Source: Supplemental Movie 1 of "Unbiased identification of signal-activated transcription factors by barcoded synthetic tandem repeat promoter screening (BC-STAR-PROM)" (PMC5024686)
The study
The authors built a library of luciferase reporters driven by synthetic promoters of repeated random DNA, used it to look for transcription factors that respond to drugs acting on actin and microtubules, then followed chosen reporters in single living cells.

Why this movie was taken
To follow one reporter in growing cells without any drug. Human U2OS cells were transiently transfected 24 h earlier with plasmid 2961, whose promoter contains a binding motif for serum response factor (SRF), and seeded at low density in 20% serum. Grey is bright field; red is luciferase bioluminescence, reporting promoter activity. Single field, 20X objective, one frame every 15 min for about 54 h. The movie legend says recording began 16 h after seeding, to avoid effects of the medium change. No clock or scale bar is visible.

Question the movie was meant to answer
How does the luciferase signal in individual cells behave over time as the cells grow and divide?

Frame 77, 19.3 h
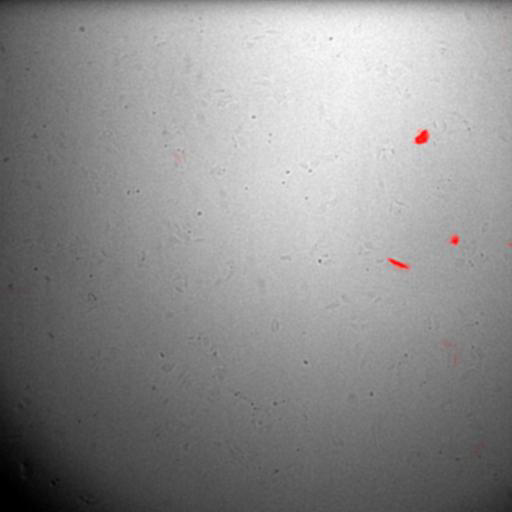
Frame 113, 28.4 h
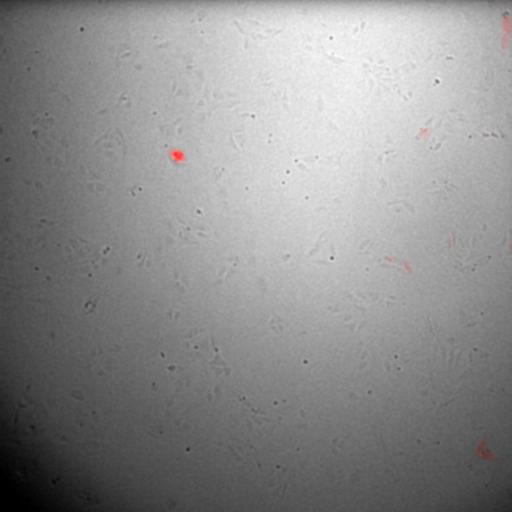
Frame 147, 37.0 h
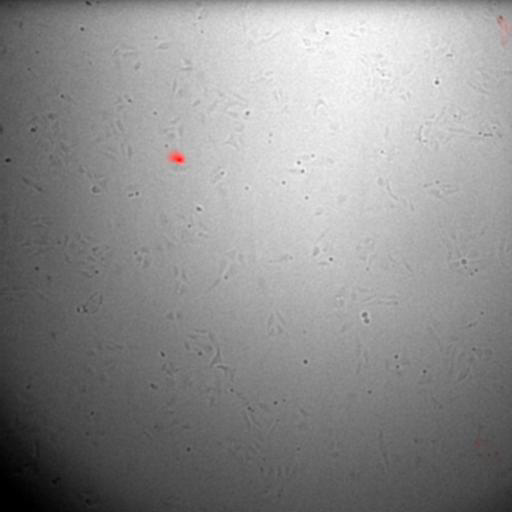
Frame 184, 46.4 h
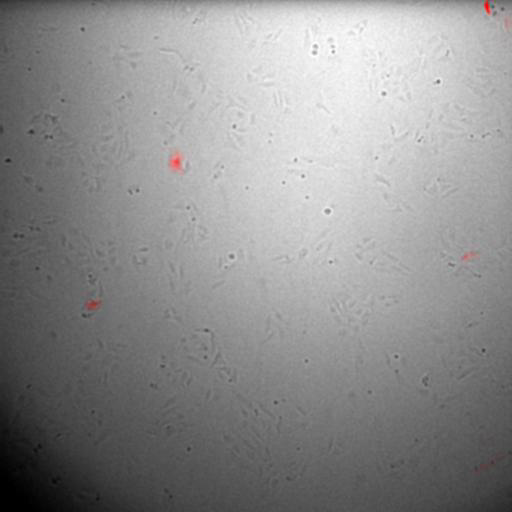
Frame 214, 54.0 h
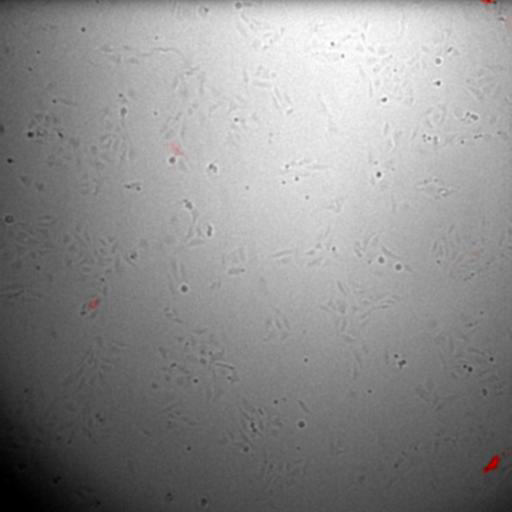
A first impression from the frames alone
Late reporter onsets cluster at places that already had lit cells. Seen: the later onsets (lower-right corner from about 19 h and again after 46 h, upper-right edge at about 26 h and 43 h, left of centre at 26.6 h, right side at 37.5 h, lower left at 43.4 h) all lie at or near places that emitted earlier. The only clear onsets at previously dark spots occur early, at 3.3 h and 7.9 h. Many unlit colonies elsewhere never light. Inference: late pulses may be repeats within plasmid-bearing lineages rather than first activations in fresh cells, so silence between pulses would be reversible and loss of light would not mean loss of plasmid. Contrary view: emitters concentrate on the right side, so some overlap is expected by chance, and at the edges a different cell may have moved in.

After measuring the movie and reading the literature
Reporter flashes return where cells flashed before
Late in the movie, light from the transfected reporter reappears almost only at or next to places that shone earlier, probably because few cell families carry the plasmid, although only one of five sites gives good evidence that the same family went dark and relit.

The test that would settle the cause, lineage tracing with a nuclear or plasmid marker, cannot be run on this movie. What can be counted is position.

In the second half of the movie light seldom appears in fresh territory. Of ten late onsets found automatically, eight lie within 10 px of earlier light against 1.15 expected from unlit objects; taking one onset per place, five of seven do against 0.81 expected. All seven are within 16 px at the working threshold, but at the strictest threshold two are not. The two clear early onsets lie 46-53 px from any earlier light.

The places merge into five sites by eye. Three are on the right, where 38-49% of unlit objects are equally near, so these alone are not significant. The weight rests on left and lower left, with chance fractions of 6% and 8%.

At lower left an isolated clump glows faintly until about 10 h, stays dark for about 33 h while growing to four or five cells, with no outside cell seen joining in frames sampled every hour, and then one cell lights at 43 h. This is the only good case of a relit family, 1 of 5. At left a dim cell fades; a cell in the same small group divides at 25.4-26.1 h, and strong light starts at 26.6 h within about 3 px of the old emitter. The light seems to lie over the upper cell, which may be the same emitter or its neighbour. At the three right-hand sites kinship is unresolved.

The simplest account, inferred rather than shown, is plasmid distribution: few cells were transfected, and only their descendants can light. In support, stable 3T3 cells, all carrying the reporter, show no enrichment per place (5 of 36 against 4.1 expected, and 2 of 23 against 3.7, at similar coverage), though cell type and density differ, and repeats within places do raise the raw count in movie 3 at low threshold. The control plasmid is inconclusive: 3 of 5 against 1.0, with p between 0.007 and 0.32 by threshold, and one bright late onset 57 px from earlier light. The effect is therefore not shown to be SRF-specific.

The paper reports a burst between divisions, shows one cell in Figure S7C, and reports recurrent induction in stable cells. It does not map late onsets in the parts opened. Mitosis-linked plasmid expression is known in U2OS, and late expression in one daughter in HeLa; family memory of luciferase activity is known in stem cells. The observation is sound for this movie, and largely what transient transfection predicts. What remains is a caution from one clump: a dark family may still carry a working reporter.

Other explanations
1. Chance overlap because emitters crowd the right: enough for the three right-hand sites alone (about 0.08), poor for left and lower left (0.057 x 0.079). About 15% for the whole pattern; quite possible at the right site, where the old pair stays about 20 px away and fades.
2. Neighbour in the same clump that is not kin: cannot be excluded at left (two or three touching cells), about 25% there; about 10% at lower left, because the clump was already one or two bodies with debris at the start.
3. Cytoplasmic plasmid entering the nucleus at a later mitosis: at left a neighbour divides at f101-104, but light at f106 seems to lie over the upper, non-dividing cell, and 30 min is shorter than the published 2-5 h in U2OS. About 10% at left; untested elsewhere.
4. SRF-specific memory: not needed. The control leans the same way and stable SRF cells show none per place. Under 10%.
5. Display or compression: red is saturated and blocky, but onsets last hours and follow cell outlines; counts hold at four thresholds for the 10 px measure. Under 3%.

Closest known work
PMC8776997 (opened, passages; nearest): transfected plasmid is expressed only after mitosis in HeLa and U2OS, 2-5 h after chromosome segregation; late expression often in one daughter only (seen in HeLa). Same: U2OS, transient plasmid, mitosis-linked expression. Differs: first expression from a constitutive promoter, no second pulse after darkness.
PMC5024686 (source, opened): same movie; bursts per division and recurrent bursts in stable cells; no test of where late onsets fall.
PMC6418128 (opened, passages): short-lived luciferase in mouse ES lineages; activity correlated between sisters and passed from mother to daughter. Differs: integrated genes, proper lineage tracing.
PMC12813672 (abstract only): MRTF-SRF needed for proliferation.
Left as new: the position count in this movie, and one clump that relit after a long dark gap.

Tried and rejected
- All-field null alone: overstates the case because emitters crowd the right; side-matched null added.
- Counting every onset as independent: collapsed to places and to five sites by eye.
- The weak enrichment first measured in stable movies (39 of 101, p=0.0015; 150 of 247, p=0.04): movie 3's disappears once repeats at one place are collapsed (16 of 68, 16.1 expected). With all onsets at low threshold it persists (21 of 49, 12.1 expected, p=0.003), so repeats at the same place do occur there. Movie 5's disappears with a later start (49 of 104, 52.4 expected).
- Left onset as a newborn daughter of the cell dividing at f104: an upper cell was already present and the light lies there; ambiguous.
- Right site as the old pair relighting: continuity not traced.
- Clustering specific to the SRF reporter: not supported.
- Mitosis-to-onset timing across sites: not possible at this resolution.
- One script printed nothing and was rerun in parts.

